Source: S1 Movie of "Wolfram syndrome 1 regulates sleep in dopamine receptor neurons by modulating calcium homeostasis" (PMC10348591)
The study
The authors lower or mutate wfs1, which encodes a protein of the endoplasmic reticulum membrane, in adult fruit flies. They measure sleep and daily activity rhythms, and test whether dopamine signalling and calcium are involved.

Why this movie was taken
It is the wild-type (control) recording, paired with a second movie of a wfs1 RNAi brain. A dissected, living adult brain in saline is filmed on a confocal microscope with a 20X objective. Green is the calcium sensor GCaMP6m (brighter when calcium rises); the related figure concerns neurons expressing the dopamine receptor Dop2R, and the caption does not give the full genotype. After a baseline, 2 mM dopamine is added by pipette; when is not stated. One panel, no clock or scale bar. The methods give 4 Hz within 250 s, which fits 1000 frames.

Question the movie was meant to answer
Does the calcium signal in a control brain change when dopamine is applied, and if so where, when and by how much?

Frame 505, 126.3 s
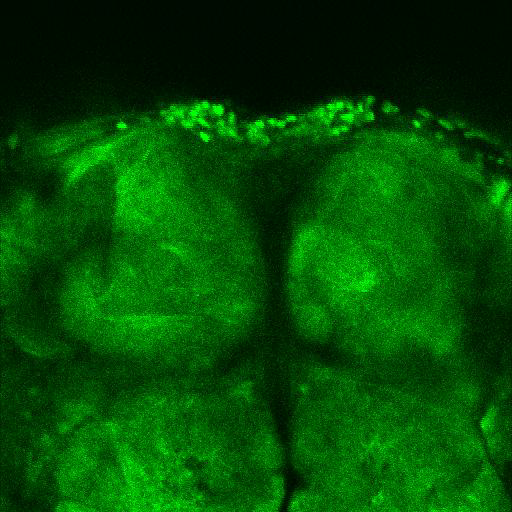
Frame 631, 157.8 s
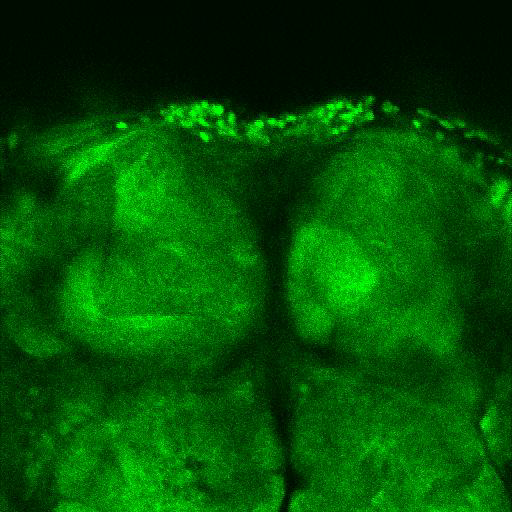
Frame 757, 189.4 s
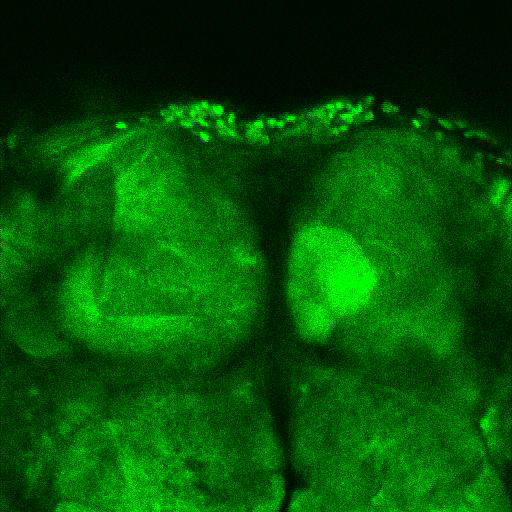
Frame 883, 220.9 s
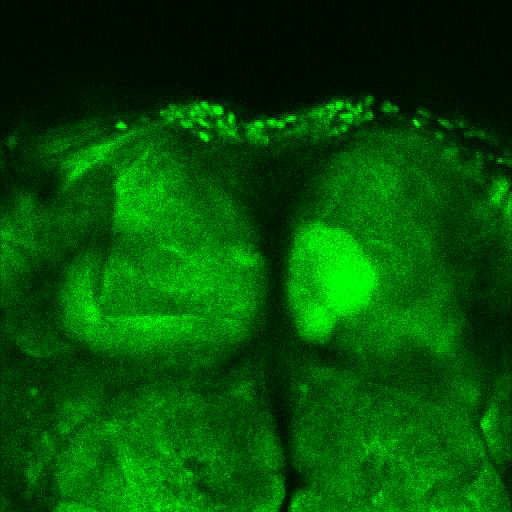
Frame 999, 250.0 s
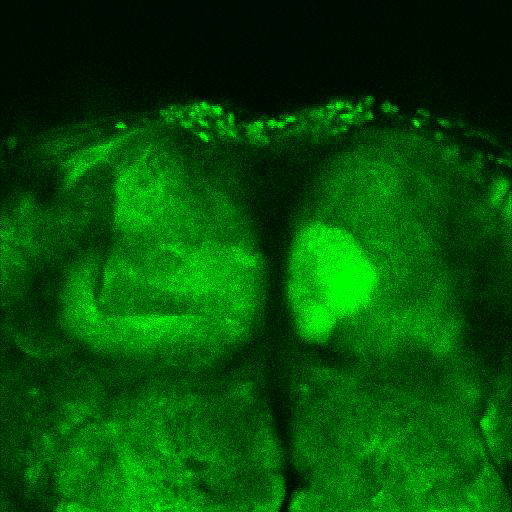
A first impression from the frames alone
One bounded neuropil domain switches to a high, sustained GCaMP signal, almost only in one hemisphere. Seen: between about 110 and 126 s the tissue between two bright patches fills in to a rounded domain with a sharp border. It keeps this outline while brightening until part of it clips. Tissue just above and lateral gains little, and the mirror region is far fainter. Inference: a rise inside a fixed border suggests a compartment of co-regulated neurites, probably Kenyon cell axons, rather than a lobe sliding into focus. Bath dopamine should in principle reach both sides, so the strong asymmetry is unexplained. Uneven penetration, dissection damage, a tilted plane or a real left-right difference could produce it.

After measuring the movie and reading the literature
One brain side responds to dopamine much earlier
In one control fly brain filmed while dopamine was added, the calcium signal in a sharply bounded patch beside the midline, probably the inner end of a memory-centre lobe, stepped up almost all at once and stayed high, while the lobe on the other side followed later (about 20 to 80 seconds, depending on how it is measured) and less strongly.

What cannot be tested comes first. This is one control brain, without red marker, z-stack, vehicle, tracer or counterstain. Cause and mechanism are therefore inference.

What is seen: beside the midline on the right, one bounded domain rises to at least 3.5 times baseline while both antennal lobes stay within 10%. A medial-edge patch rises first (steepest frame 365). The rest then steps near frame 459, half of the pixels within frames 455-463. The step is present in 6041 of 6637 domain pixels and only 11 of 423 tiles outside, most of them in one right-lateral cluster. A slower second rise follows near 670-720. The outline barely moves from frame 481 on, apart from about 3 px laterally, while contrast across it grows from 1.39 to 2.06.

The asymmetry claim must be narrowed. The left medial lobe also responds, reaching 2.1 and still rising at the end. The right excess is 3.7 times the left at frame 491 and 2.5 times at the end, with the right clipped. The lag is 90 to 322 frames depending on criterion. The right patch-first order holds for at least 6250 of 6271 pixels; on the left for only 74-96%, so the order is not firmly shared, and the abrupt step is seen in one of two lobes.

Focus is the main technical rival. Against it: no texture jump elsewhere at the step and a fixed outline. For it: texture slowly changes inside and outside the domain, surface cells and a far-left patch change 3.5-fold, and the texture control is uninformative right-laterally. I put real calcium at about 80%. Acidity or injury from 2 mM dopamine hydrochloride is untested. Uneven exposure, tilt or damage is the likeliest source of the lag.

Shape and position fit the medial mushroom-body lobe labelled by Dop2R-GAL4; sub-lobe and cell type are not shown.

The RNAi movie has only a weak symmetric rise. The paper's S8F plots an average delayed step and a wide spread of maxima, but not where, in how many phases or on which side. Its control average steps earlier and then declines, which this domain does not. The nearest other work I opened reports one-sided dopamine release after one-sided stimulation and dopamine-driven calcium at the lobe tip. What remains is a spatial detail of a known response in one brain.

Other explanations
1. Lobe or tissue moving into focus, about 15%. For: slow texture loss inside and outside the domain, surface cells and far-left patch changing strongly, 3 px lateral shift. Against: near-simultaneous step filling a fixed outline, no texture jump at the step outside.
2. Injury, acid/osmotic effect or local depolarization, about 25% (compatible with a real calcium rise). For: sustained, threshold-like, explant, 2 mM dopamine hydrochloride by pipette. Against: no expanding front in the main step, antennal lobes spared. Needs vehicle at the same pH; not run.
3. True left-right difference in dopamine sensitivity, about 5%. n = 1 brain; the late left response speaks against an all-or-none difference.
4. Different optical plane left and right: likely contributes to the amplitude difference (about 50% that it does). If the planes cut different compartments it could contribute to the lag too; not excluded.
5. Display or encoding artefact, under 2%: antennal lobes are flat; clipping only hides rise.

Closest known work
Nearest: PMC10348591 (source, opened): same experiment; average delayed GCaMP step and wide spread of maxima. Left as new: the place, near-simultaneous step, second phase and left-right lag in 1 brain.
PMC5262376 (opened, passages): isolated brains; dopamine alone induces long-term enhancement of MB responses; one-sided antennal-lobe + NMDA stimulation releases dopamine only on that side. Differs: one-sided stimulus, readout plasticity or vesicle release, not a sustained calcium step.
PMC4637407 (opened, passages): PAM dopamine-neuron activation raises calcium transiently in gamma5 beta'2a output-neuron dendrites through D1 receptors. Same likely region; different cells and time course.
PMC4596083 (opened, passages): nicotine-evoked MB calcium propagating from calyx to lobes. Different drug.
PMC10616905 (opened, passages): medial-tip compartments as units of dopamine-dependent change, in vivo.
PMC5425253 (opened, passages): explant Kenyon cell to dopamine neuron coupling.
A DAMB-Gq calcium paper is recalled only; searches 18 and 25 did not return it.

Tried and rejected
Repeated frames; in-plane drift; global gain (antennal lobes flat); temporal averaging (residual correlation about -0.09); travelling wave in the main step; sudden refocus at the step (weak in the right-lateral region); strict one-sidedness; a brain-wide event at frame 459 (11 of 423 outside tiles). A single mirrored mask gave 1.99 for the left but the planes are not mirror images, so the left lobe's own outline was used. A strict 'patch first on both sides' claim is dropped: it holds on the right, only for 74-96% of pixels on the left.

